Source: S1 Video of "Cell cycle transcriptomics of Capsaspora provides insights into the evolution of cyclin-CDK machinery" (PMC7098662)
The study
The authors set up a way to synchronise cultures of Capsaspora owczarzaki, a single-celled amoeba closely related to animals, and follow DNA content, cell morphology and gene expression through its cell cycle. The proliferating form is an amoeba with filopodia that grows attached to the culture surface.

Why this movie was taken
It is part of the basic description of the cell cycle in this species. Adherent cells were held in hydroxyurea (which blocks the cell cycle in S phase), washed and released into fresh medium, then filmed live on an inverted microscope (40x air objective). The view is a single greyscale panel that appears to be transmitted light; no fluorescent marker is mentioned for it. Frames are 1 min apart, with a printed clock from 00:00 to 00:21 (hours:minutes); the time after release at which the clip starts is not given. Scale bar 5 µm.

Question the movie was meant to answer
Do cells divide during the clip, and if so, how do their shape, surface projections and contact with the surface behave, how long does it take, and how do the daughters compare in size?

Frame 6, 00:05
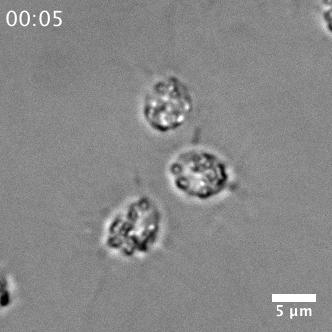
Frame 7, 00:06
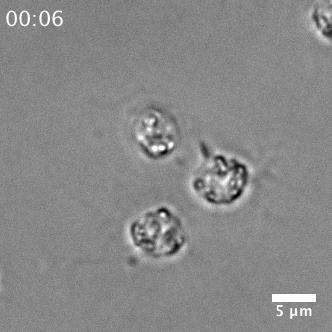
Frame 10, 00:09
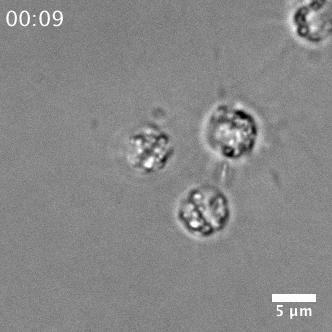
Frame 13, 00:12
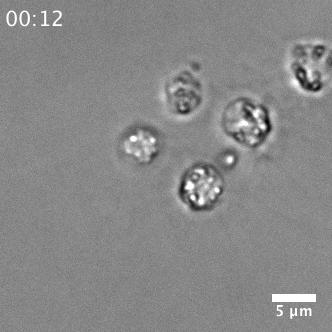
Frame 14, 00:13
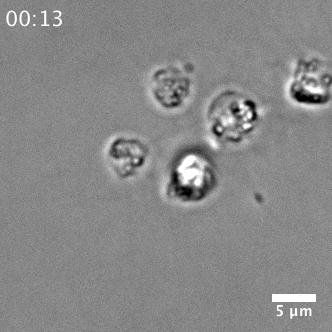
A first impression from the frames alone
Two non-sister amoebae behave as if joined by a stiff or elastic link while one of them approaches division. Seen: from 00:07 to 00:09 the centres of these cells stay about 9-10 µm apart, although both move 3-4 µm in one minute and their joining axis swings. The upper mother hardly moves at 00:07-00:08. A short bright rod appears in the gap at 00:08-00:09. At 00:10 the middle cell is about 14 µm away and a double-edged rod lies in the gap, roughly along their axis. By 00:11 the cells are again about 8.5 µm apart and a rod projects from the middle cell. The notes treat the rod as a defocused filopodium and do not use the constant spacing or the stretch and return. Inference: a filopodium may tether neighbours, act as a strut, stretch and pull them back. Local eddies or coincidence at 1-min sampling remain possible.

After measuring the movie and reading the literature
Neighbouring amoebae keep near-constant spacing, cause unproven
In one group of three Capsaspora amoebae the middle cell stayed 8–11 µm from both neighbours for ten frames, then moved apart and back once, but the rod seen between two of them appeared only late and was not seen to join them when they were furthest apart.

What cannot be tested comes first: this movie has one focal plane, no label, no flow tracer and one frame a minute, so neither a continuous link nor a force can be shown.

The geometry described is there. The middle amoeba and the lower mother sit 9.3–9.6 µm apart at clocks 07–09 (mask centroids), reach about 15 µm at 10 and are back at 8–9 µm at 11. Both move 3–4 µm in only one of the two steps. The crop is fixed and no frames repeat.

The constancy does not begin with the rod. It holds from the first frame, and the middle cell keeps similar constancy with the upper mother, while the two mothers vary from 8.6 to 16.1 µm. In 2 of 3 early pairs the relative motion over clocks 0–9 is mostly pivoting (p about 0.001–0.002). Several results count against making much of this. If clock 10 is included the restriction is gone (p 0.62 and 0.12). Only 2 of 5 late neighbour pairs show it, uncorrected. Three-frame spacing as tight as the reader's occurs in 5 of 31 other windows. Steps of the two cells are uncorrelated.

The rod is probably a defocused filopodium of the middle cell. It touches that cell at 11 and 13 and lies within 23 degrees of the direction to the lower mother in 6 of 6 frames. The gap between these cells is fully bridged by signal in 0 of 8 frames at clocks 0–7, in both frames at 08–09, and not at 10, the one frame that tests stretching. An out-of-focus link remains possible. The middle cell also has signal filling its short gap to the upper mother at clocks 1–6, perhaps partly halo, so that pair is not a rod-free control.

The opposed out-and-back movement is the strongest hint of elasticity. But large reversals occur in 4 of 51 step pairs, including a bigger one in a left-hand daughter, so it is not unique to this pair.

Best account: ordinary filopodial contact and stand-off between close neighbours, with chance and local disturbance as serious rivals. Source Fig 2A prints these same frames, rod included, without comment. The nearest paper opened, PMC13171883, already shows Capsaspora filopodia joining and pulling neighbours in lipid-induced aggregation. What is left as new is a possible spacing effect in one dividing group, unproven. Fast labelled imaging with beads, and cutting a strand, would decide.

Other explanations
1. The visible rod is one stiff or elastic M–L tether: about 12%. FOR: rod faces L in 6 of 6 frames (rod and L azimuth correlation 0.68, n=6); M and L reverse together. AGAINST: spacing was near constant for eight frames before the rod; at clock 10, the one frame that tests stretch, only 57% of stations exceed the background 99% level, with contrast 3–5 grey levels above the rod and 4–5 below it, against an empty-background 95% level of 5.8. In the same frame the same measure fills the U–L gap (6 of 6 stations), so faint strands are detectable; a strand out of focus at both ends is not excluded. No attachment to L is resolved in any frame. A rigid strut is contradicted by the 5 µm excursion.
2. Independent motion, coincidence and selection: about 25%. FOR: 5 of 31 other windows as tight; uncorrelated steps; loss of restriction with clock 10. AGAINST: ten-frame restriction in 2 of 3 early pairs, post hoc.
3. Local flow, a knock or weak attachment, mainly for clock 10: about 18%. FOR: dividing cells slightly detach; w makes a larger out-and-back move with no strand to its nearest non-lifted neighbour c above noise along most of the gap at clock 17. AGAINST: M and L move in opposite directions, which stage shift cannot give and uniform flow would not. No tracer, so untested.
4. Loose debris or a bacterium: low. The rod meets M at 11 and 13 and similar rods surround other cells.

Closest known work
Nearest: PMC13171883 (EMBO Rep 2026; opened in passages). Filopodia connect neighbouring Capsaspora cells and, after lipid addition, contacting filopodia retract and pull cells together. Same: species, intercellular filopodia, pulling. Differs: lipid-induced aggregation, membrane label. Left as new: only that spacing stays near constant, then stretches and returns, in one group in dividing adherent culture.
PMC13366479 (opened): restates this and shows connected filopodia in Ministeria aggregates.
PMC6001378 (opened): filopodial retraction and breakage; cell body held off the substrate by filopodia. No neighbour tether in the passages read.
PMC12422584 (opened): filopodia up to 24 µm, so a 15 µm link is within reach.
PMC10959527 (opened): contractile behaviour and suggested pulling in Hippo-mutant aggregates.
PMC3870316 (not opened; abstract): regulated aggregation.

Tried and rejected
Crop-tracking or repeated frames as cause: rejected. Step correlation as a sign of linkage: null for M–L (p 0.58), M–U p 0.053. Step-permutation null (p 0.000) rejected as destroying position dependence; isotropic and excluded-contact nulls used. My earlier argument that M–U is constant with no projection in its gap is withdrawn: a check finds signal across that gap at clocks 1–6. Small-object census dominated by halos, qualitative only. First enlarged pictures failed by display scaling, redone. Searches for filopodial tethers holding spacing found nothing closer.

